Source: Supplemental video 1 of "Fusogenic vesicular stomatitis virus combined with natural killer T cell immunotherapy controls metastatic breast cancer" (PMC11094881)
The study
The authors engineer an attenuated oncolytic vesicular stomatitis virus (VSVΔM51) to carry reovirus FAST proteins, small proteins that make infected cells fuse with neighbours into multinucleate syncytia. They test these viruses on 4T1 mouse mammary carcinoma cells in culture and in mice, alone or with natural killer T cell therapy.

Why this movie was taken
It is part of the work on how infected tumour cells behave, with calcium as one readout. Cultured 4T1 cells express the calcium sensor GCaMP6s (shown in grey, brighter when cytosolic calcium rises) and were infected with VSV-p15, carrying the baboon reovirus p15 protein, at an MOI of 1. Imaging began about 14 h after infection, when syncytia were apparent. Spinning disk confocal, 20x, 488 nm, one image every 0.45 s for 9 min; the movie file may not show every image. Single panel; the printed clock counts seconds from the start of recording. A 3D Gaussian blur was applied to reduce noise. No scale bar is visible in the frames seen.

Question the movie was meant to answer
Does calcium change in cells of a VSV-p15-infected culture over these minutes, and if so, when and in which cells?

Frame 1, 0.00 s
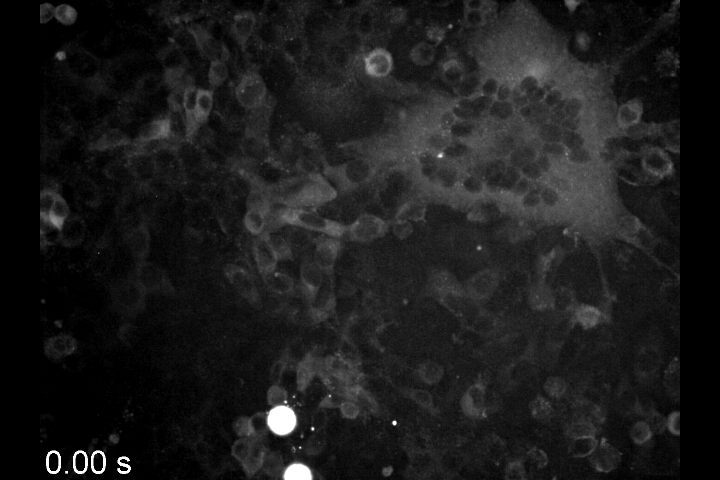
A single giant syncytium dominates this 4T1 culture. Several dozen nuclei sit in one shared, undivided cytoplasm, showing as dark ovals because GCaMP6s is largely kept out of them. They are gathered in a rough ring around a central area, with a broad nucleus-free margin that tapers into thin processes. In infected cells, VSV drives synthesis of p15, which reaches the plasma membrane and merges it with that of neighbours; each fusion adds a nucleus and cytoplasm to the common pool. Smaller cells with one dark nucleus still surround the syncytium, and the frame cannot say which of them are infected.

Cells normally hold cytosolic calcium near 100 nM by pumping it into the ER and out across the plasma membrane, so release from stores or a leak in the membrane would brighten the sensor. The recording asks whether that happens here, and whether a rise stays local or spreads through the shared cytoplasm.

For now the syncytium looks quiet: its signal is moderate and fairly even, apart from a diffuse brighter patch beside the nuclear ring, which could be calcium or just thicker cytoplasm. Two rounded, saturated bodies elsewhere are probably dying cells overloaded with calcium. One frame cannot separate calcium level from sensor amount.

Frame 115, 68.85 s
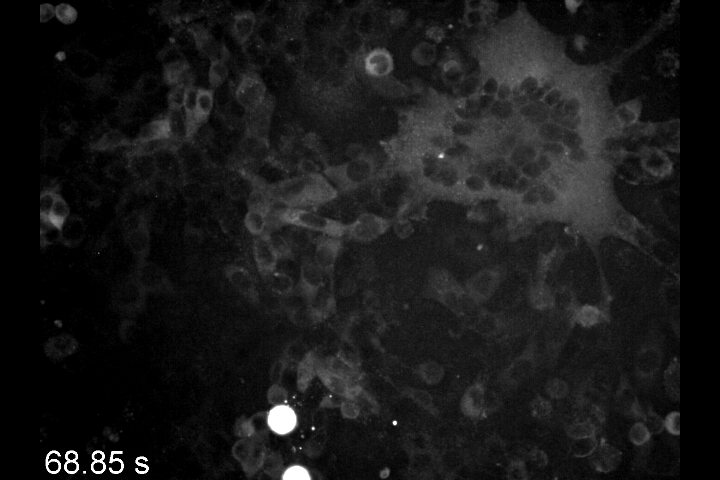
The syncytium is pulling in its thin outer margin while its calcium stays roughly steady, apart from one brief local rise. The tapered sheet facing the neighbouring cells withdraws by a few nuclear widths, mostly after about 34 s, leaving a ragged, spiky edge; the opposite margins become more sharply concave. The nuclear ring barely moves, so the whole syncytium is not collapsing. Probably peripheral adhesions are giving way under actomyosin tension. No global calcium rise is apparent before the retraction. The diffuse patch beside the nuclei fades gradually, which fits a local calcium decline or cytoplasm spreading out there.

A small cell against the syncytium's lower margin gives the first clear calcium event: it rises from about 40 s, is brightest near 43–46 s and is almost at rest by 57 s. Recovery within about 15 s suggests working pumps and a transient, perhaps from ER release, rather than lasting membrane rupture. The adjacent syncytium does not brighten with it, so the two probably do not share an open cytoplasm. From about 57 s a tapering tongue of the syncytium's own margin, a few nuclear widths along, brightens to roughly double its signal, peaks near 62 s and fades by about 68 s. This delay leaves open a signal passed between them.

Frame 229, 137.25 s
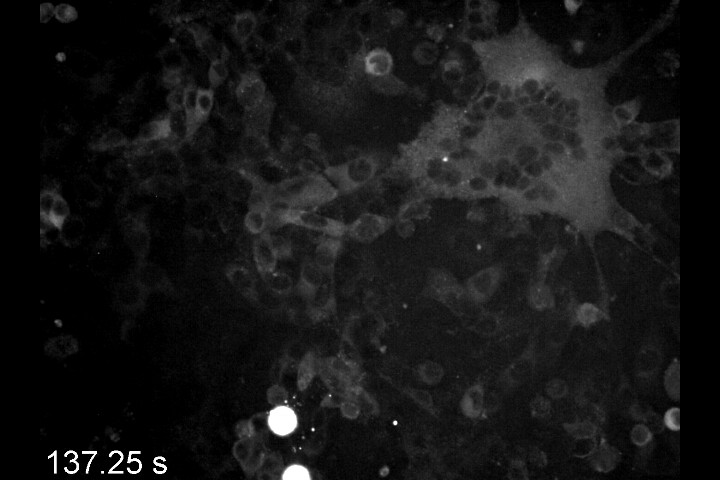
The syncytium produces a brief calcium rise confined to one corner of its margin, showing that a shared cytoplasm need not carry a signal everywhere. GCaMP6s brightens in a ragged patch of the retracting edge from about 84 s, stays high from 88 to 93 s and is back to baseline by about 98 s, while the rest of the syncytium stays steady. Buffers and pumps probably clear the calcium before it spreads. A single-nucleus cell just beyond the patch follows about 4 s later, peaking near 93 s. This order suggests the cell answers a signal leaving the edge, perhaps locally leaked ATP; a fusion pore is possible, but no merger of the two is visible.

The corner that flashed then draws inward several times faster than before, leaving a straighter edge by 137.25 s. Calcium could have boosted myosin contraction or loosened adhesions there, but the margin was already retracting, so it is not the sole cause. The upper lobe also narrows, and a diffuse patch beside the nuclear ring slowly brightens, perhaps cytoplasm thickening as the lobe shrinks, or a sustained calcium rise.

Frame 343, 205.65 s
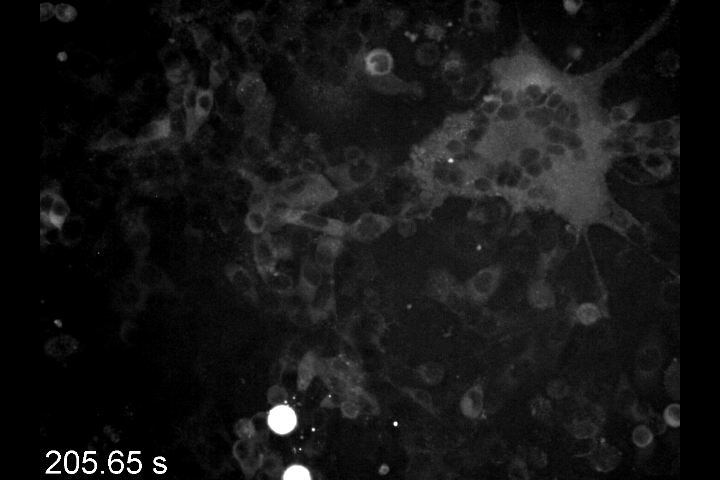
The syncytium has its strongest calcium rises so far, again confined to one region, the upper lobe. GCaMP6s brightens at the lobe's retracting corner from about 138 s, spreads inward by about three nuclear widths and saturates by 141–146 s. Small cells beside it follow within a few seconds, and cells just above it by about 147 s. As the corner dims from 148 s, the lobe's opposite, concave margin lights up, peaks near 155 s and fades by about 167 s, with a faint rebound near 171 s. The cytoplasm between the two sites brightens only slightly, so this looks less like one regenerative wave than two bounded rises about 10 s apart, perhaps linked by a weak calcium gradient or an outside signal. The central and lower cytoplasm stays steady. Neighbours again respond after the edge, which favours a released trigger such as ATP, though this is unproven.

The lobe's flashed corner then withdraws faster than before. Meanwhile the margin facing the neighbouring cells turns from grainy to knobbly, with rounded protrusions by 205.65 s. These are probably blebs, where cortical contraction pushes membrane off a weakened cortex. That margin shows no strong calcium rise beforehand. A small patch on the lower margin flashes near 185 s.

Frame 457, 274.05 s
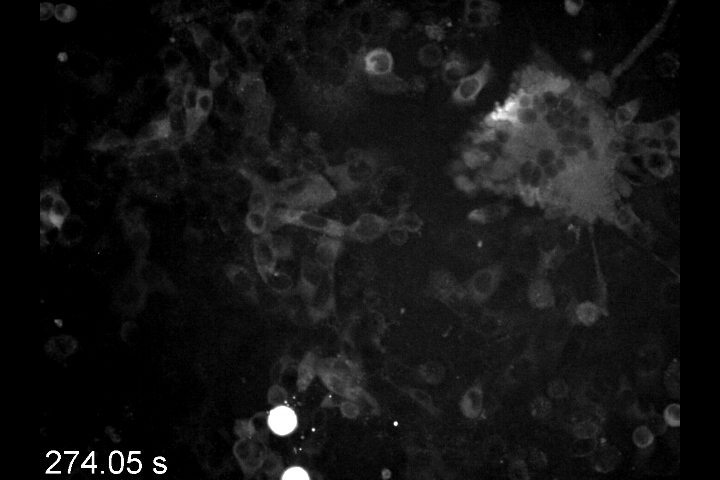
The syncytium has gone from edge retraction to contraction of the whole body, and its calcium rises now last longer. Short flashes come first: GCaMP6s brightens at the base of the upper process at 216.45 s and is dim again by 228.60 s. A patch on the lower margin then stays bright from 228.60 to about 251 s, and the margin below the upper lobe brightens from 251.10 s and is still climbing at 274.05 s. Failing pumps or a leaky membrane could explain such persistence. The deeper cytoplasm stays steady, so there is still no global rise.

Between 240 and 251 s the syncytium pulls off its neighbours, leaving a thin tether to a bright, calcium-rich or sensor-dense bleb cluster; both are gone by 274.05 s. Large blebs now cover much of its edge, and the nuclear ring, stable earlier, is crowding inward, probably as actomyosin tension outpulls the remaining adhesions. A single-nucleus cell near the brightest margin also lights up, again fitting a locally released signal such as ATP.

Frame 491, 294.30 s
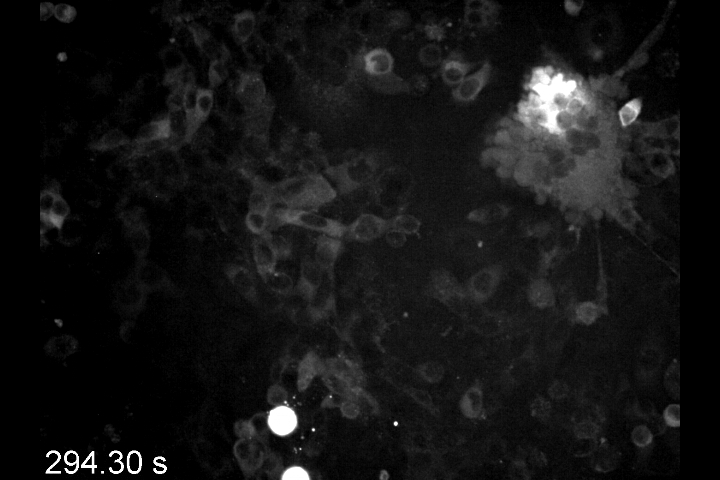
The syncytium launches its largest calcium rise yet, and for the first time it invades the nuclear region rather than staying at the edge. The upper lobe is only slightly bright at 290.70 s; by 294.30 s GCaMP6s is saturated in its blebs and in the cytoplasm between the upper nuclei, while the lower half is still dim. Such a fast rise probably reflects ER release amplified by calcium itself, or influx through stressed membrane. This could be a wave caught mid-spread or another bounded event. The filled blebs probably remain open to the cytoplasm.

Before this, the margin that was bright at 274.05 s faded almost to baseline by 288.45 s, so my suggestion of failing pumps or a lasting leak there is weakened. The small cell near the lower margin that fired at about 45 s also flashed again near 277 s. A single-nucleus cell on the opposite flank brightens about 2 s after the lobe, before the wave has crossed the body between them, again fitting a diffusible trigger such as ATP. Meanwhile the body keeps drawing inward and its free-edge blebs round up, so contraction continued while calcium was falling.

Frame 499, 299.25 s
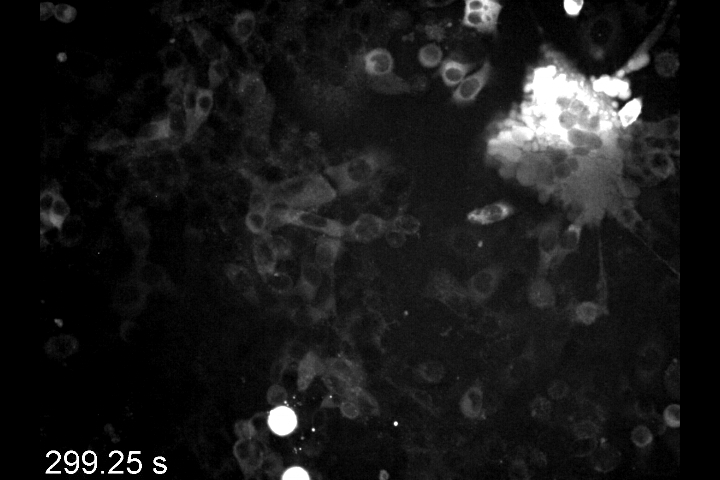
The syncytium's calcium rise is now a spreading wave, which settles the question left open in the last note: it is not a bounded event. From the upper lobe, high GCaMP6s signal advances by a few nuclear widths in about 5 s. It crosses between the nuclei to the far flank, reaches the blebs at the base of the upper process by 297.00 s and the process itself by 299.25 s, and then begins to fill the large blebs on the free edge. The lower cytoplasm is still dim. Cytoplasm already invaded stays bright, so calcium is probably being regenerated at the front by ER release or influx, faster than pumps can clear it.

Separate small cells also switch on, including cells above the syncytium and, from 297.90 s, an elongated one just across the cell-free gap from the lower free edge. That cell is the small one that fired at 45 s and 277 s, left behind when the margin retracted, so it is a repeat responder whose pumps work. Cells beside the lower tip brighten slightly before the wave reaches that tip. Spread inside the syncytium therefore cannot explain these responses; an extracellular signal, probably ATP leaking from stressed membrane, fits better.

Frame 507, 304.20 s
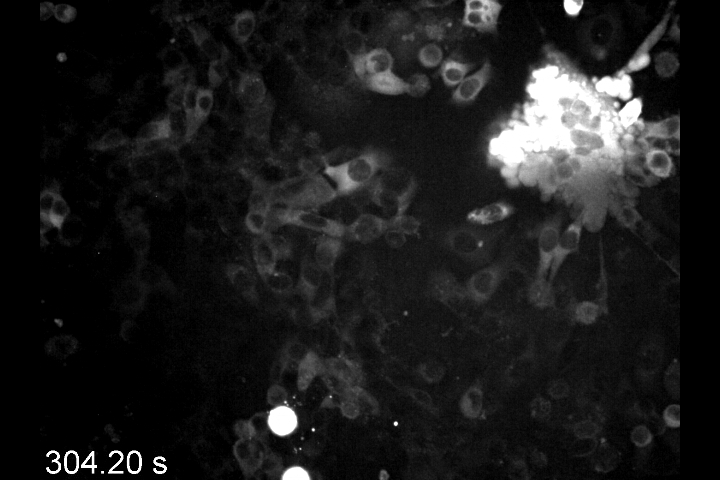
The syncytium's calcium wave keeps advancing toward the lower tip, but as a graded front: the large free-edge blebs saturate by about 302 s, while the lower cytoplasm brightens only modestly. The upper region shows no recovery, so release or influx still outpaces clearance there. At the lower tip a broad, smooth bleb swells out from about 300.6 s while its GCaMP6s signal is still moderate. High calcium is therefore not needed to start it; cortical tension and internal pressure from the contracting body probably are.

Around it, the response is moving outward through separate cells. A round cell on the near flank and the pair below the tip brighten, as do more distant cells across the gap, from about 300.6 s, after the closer elongated cell. This near-to-far order fits a diffusing signal such as ATP, perhaps relayed by responders. A faint cell now emerges within the gap, so it is not entirely cell-free as I described, and gap-junction relay is less firmly excluded.

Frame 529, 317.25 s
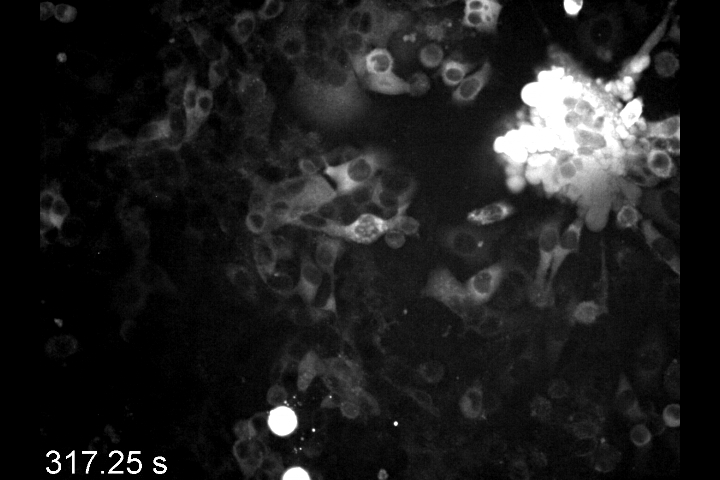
The calcium response is now reaching cells well beyond the syncytium, while inside it the wave has slowed to a gradual filling of the lower cytoplasm. Most of the upper body stays saturated, but the upper process and the blebs at its base fade from about 306 s, the first recovery behind the front. Thin compartments have a large membrane area per volume, so pumps there may clear calcium sooner.

Outside, a round cell beside the lower tip switches on by 306.45 s, then an elongated cell beyond it. Across the gap, cells brighten further, and a mottled cell in the more distant group rises from 310 s. The late response next to the tip breaks a strict near-to-far order, so receptor sensitivity or relay probably matters alongside diffusing ATP. A broad, diffuse dome above that group also brightens, perhaps a second, out-of-focus syncytium.

Free-edge blebs swell, one becoming a smooth balloon, which fits internal pressure inflating membrane with little cortical support.

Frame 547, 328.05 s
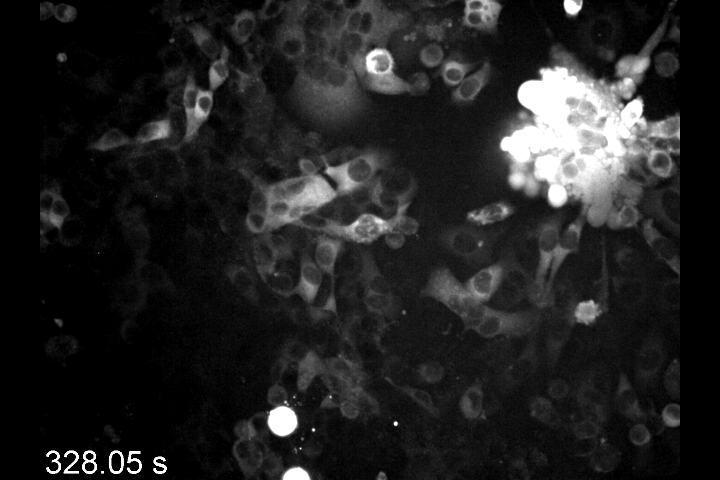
The calcium response is now recruiting a third rank of cells, the most distant so far, while the giant syncytium stays saturated across its upper body. In the group across the gap, a cell with several nuclei, probably a small syncytium, brightens fairly evenly through its shared cytoplasm from about 320 s. An elongated chain of cells beyond it follows, most strongly at 327–328 s. This lag of tens of seconds over many cell widths fits diffusing ATP, though relay between responders remains possible.

The responding multinucleate cell does not bleb or retract, so neither fusion nor a calcium rise alone is enough to cause the giant syncytium's behaviour over seconds. A small cell below the lower tip brightens with a spiky outline, perhaps contracting, while the round cell beside the tip dims, suggesting its pumps still work.

On the giant syncytium, the smooth balloon keeps enlarging, and a lower free-edge bleb swells and saturates between 322 and 327 s. Pressure and calcium-rich cytoplasm are probably still entering these blebs.

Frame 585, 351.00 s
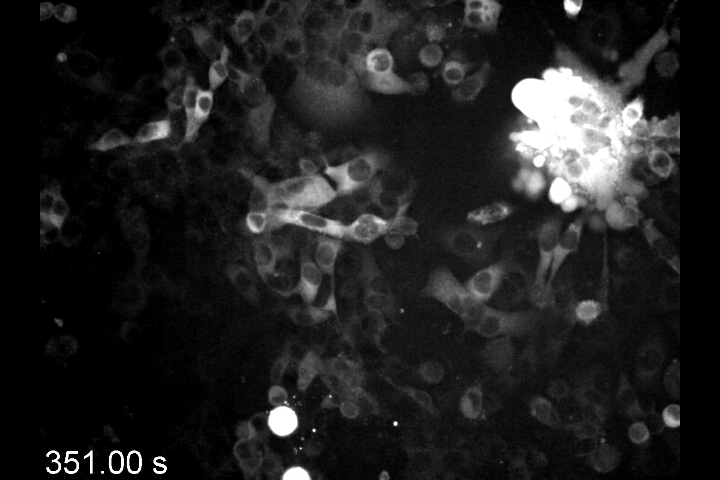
The giant syncytium reaches the peak of its first calcium rise and is only just starting to clear it, while separate cells take up and end the response at different times. GCaMP6s signal in its middle body and flank crests at about 335–340 s and slips slightly by 351 s, and the lower cytoplasm brightens until about 344 s before levelling off. The upper lobe stays saturated. Pumping is therefore beginning to match release or influx some 45 s after the wave passed.

Its blebs now diverge. The smooth balloon keeps enlarging and a rounded bleb swells at the lower tip from about 339 s, but the mid-edge cluster shrinks and becomes ragged, probably as cortex reassembles or fluid shifts into softer outlets. Two dimmer blebs beside it seem cut off from the body, perhaps pinched off. The blebs at the base of the upper process flatten into a smoother column.

Across the gap, the elongated cell beside the mottled one brightens from about 337–339 s, and a small cell at its far end is bright by 351 s. This sequence along touching cells strengthens the case for local relay alongside diffusing ATP. The ring-shaped cell nearer the dome dims after about 344 s, suggesting working pumps.

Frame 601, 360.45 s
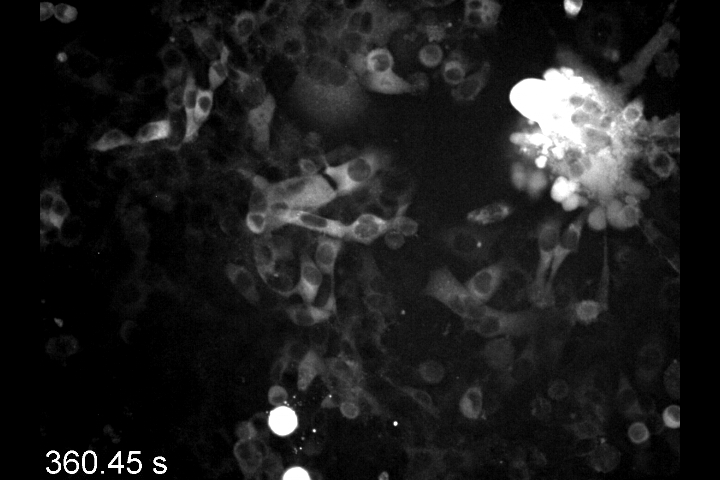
The giant syncytium is now clearly recovering. GCaMP6s signal falls through its whole main body at about the same time: the middle, the lower cytoplasm and the flank away from the free edge have each lost about a fifth of their peak by 355–358 s, and nuclei stand out again. Such a near-simultaneous fall suggests that release or influx is switching off across the body, so that pumping into the ER or out of the cell wins everywhere, although sensor leaking out or cytoplasm thinning could also dim it. The upper lobe and its balloon remain saturated, so any decline there would be hidden. Single-nucleus cells on the flank dim too, as expected if the shared trigger, perhaps ATP, is waning.

Blebbing continues as calcium falls: at the lower tip a small, dim bleb swells beside the larger one, mostly by 356 s, then holds its size. This again points to pressure rather than local high calcium. The lower free-edge bleb turns lumpy and less bright.

Across the gap, the multinucleate cell and its elongated neighbours fade slightly, while a cell beside the diffuse dome brightens modestly, so recruitment has not entirely stopped.

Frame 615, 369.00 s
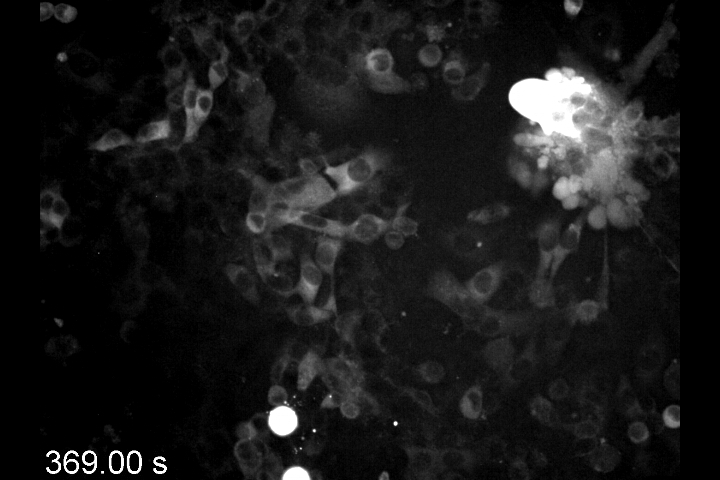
The giant syncytium's calcium recovery now covers everything except the upper lobe and its balloon. GCaMP6s signal falls steadily and together through the middle, the lower cytoplasm and the flank, to around half of the peak by 369 s, and more upper nuclei stand out as dark ovals. The lower free-edge bleb and the mid-edge cluster drop out of saturation, mostly by about 365 s. The boundary of high calcium is drawing back toward the lobe, where the wave began, so either entry or release persists there or a decline is hidden by saturation.

The blebs largely keep their size as they dim, and the balloon barely grows. Falling calcium is thus not enough to make them retract within seconds; that probably needs a contractile cortex to reassemble beneath the membrane.

Cells on the flank, the mottled cell below the syncytium and the diffuse dome also fade, consistent with a waning shared trigger. Across the gap, the responding cells fade more slowly than the syncytium's body, so clearance is under way there too but at a rate of their own.

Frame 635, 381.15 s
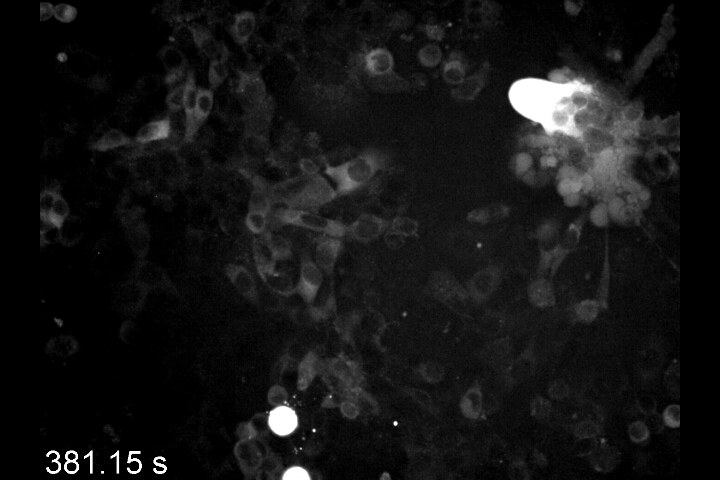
The giant syncytium's recovery now reaches the upper lobe, leaving high calcium concentrated in the balloon and the cytoplasm at its base. GCaMP6s drops out of saturation around the upper nuclei and in the small blebs capping the lobe, so part of the lobe is clearing its calcium. The balloon stays saturated without enlarging much. It may lack ER pumps or have a leaky membrane, or its decline may still be hidden. The steep step between its base and the dimmer middle body suggests continued local entry or restricted diffusion.

One of the two mid-edge blebs I suggested had pinched off brightens from about 375–378 s, as its parent cytoplasm and its partner stay dim or fade. That is either calcium entering an isolated bleb that cannot pump it out, or cytoplasm refilling a still-connected one; a shift into focus could contribute.

Most responding cells across the gap and below the tip keep fading, fitting a declining trigger, but one in the elongated chain stays bright, so clearance varies between cells.

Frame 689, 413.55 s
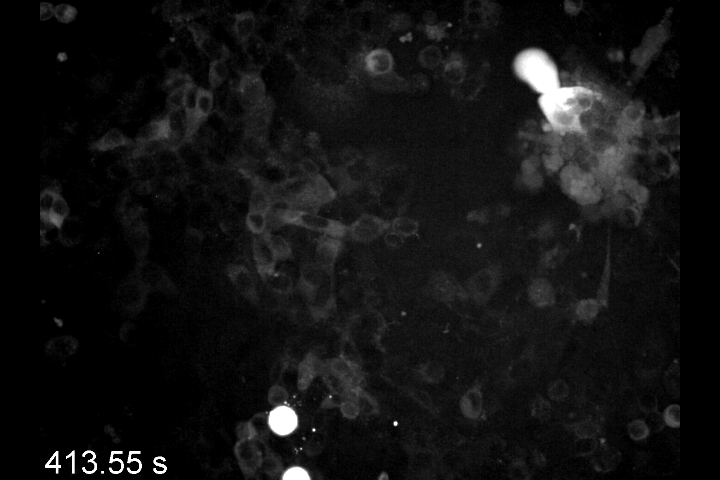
The giant syncytium is moving calcium-rich cytoplasm out of its old balloon into a new one. A small bulge on the balloon's upper side from about 387–392 s becomes a distinct bleb by 396 s, then elongates on a narrowing neck as the old balloon shrinks to a stub by 408–413 s. Probably cortex has reassembled and contracts around the old balloon, forcing its contents through a weaker spot. Retraction begins as GCaMP6s signal slips partly out of saturation in both, lowest at about 400–403 s, so calcium there is falling but still far above the body's. In other blebbing cancer cells, calcium is high in expanding blebs and drops as cortex returns in retracting ones [PMC7817837]; here retraction needs only a partial drop at most.

Around the upper nuclei the signal falls to little more than half its 372 s level by 400 s, then edges up again from about 404 s as parts of the balloon resaturate. Entry or release in the lobe has therefore probably not stopped.

The mid-edge bleb that brightened earlier fades again, so its rise was transient and offers little support for permanent isolation. Blebs at the lower tip dim and flatten, and the upper process shortens into a lumpy spindle. Across the gap, the remaining bright cells fade by about 400 s.

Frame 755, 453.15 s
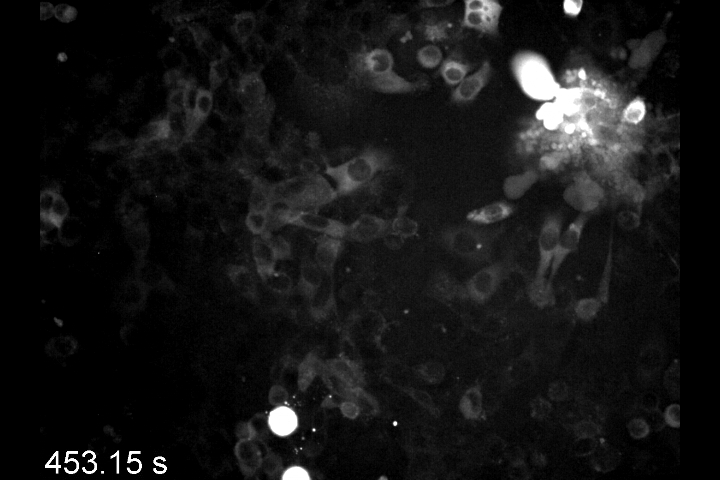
The giant syncytium is starting a second calcium rise before it has fully recovered from the first. The upper lobe never emptied of calcium. It sends out a small bright bleb by about 420 s, which saturates and becomes a cluster by 432 s. GCaMP6s signal around the upper nuclei climbs steadily from about 424 to 436 s, pauses, and climbs again after 447 s, when many small blebs around the lobe and upper mid-edge also fill. The lobe thus rises some 20 s before anything leaves it. The lower body remains dim, so this may be a new wave just leaving the lobe. ER stores may have partly refilled, or membrane there may be leaking.

Separate cells respond during the lobe's slow climb, before most of the syncytium: an elongated cell off the free edge from about 426 s, cells above it by 432 s, a flank cell and the pair below the tip by about 440 s, and one across the gap by 447 s. The trigger I called waning has therefore returned, perhaps as ATP leaking from the lobe or balloon.

At the lower tip, lumpy blebs round into one smooth, dim bleb, again showing that shape change does not need high calcium.

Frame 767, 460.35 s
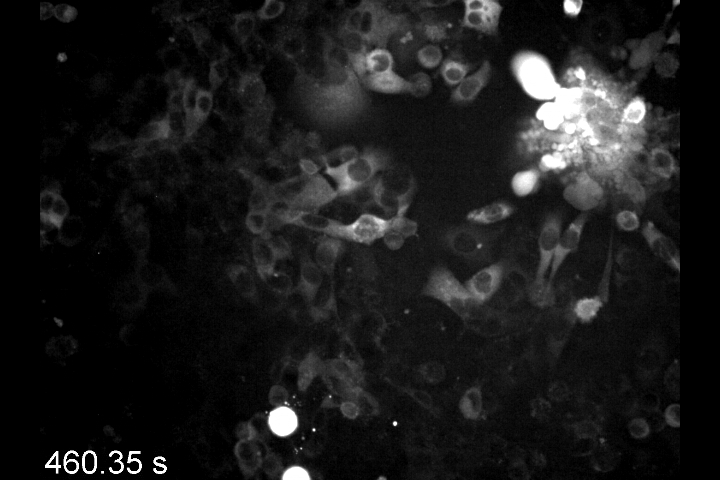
The giant syncytium's second calcium rise is now a wave, sweeping down from the upper lobe as the first did. GCaMP6s brightens through the middle body and flank, then saturates a free-edge bleb by about 458 s. The pear-shaped bleb just below it brightens steadily from 456.75 s and rounds up. This order fits calcium entering through a connection that is still open. The smooth bleb at the lower tip stays dim, so the wave has not filled it.

Separate cells near the tip again respond ahead of the wave: the round cell beside it by 456.75 s, then the elongated cell beyond by 459 s. Below the gap, one cell brightens from 454.5 s and its neighbour follows by 459 s. The diffuse dome rises from about 457 s and the mottled cell most strongly at 460 s. Many are repeat responders, so they have probably refilled their stores and kept receptors sensitive to a renewed signal such as ATP; the neighbour-to-neighbour lag also allows relay.

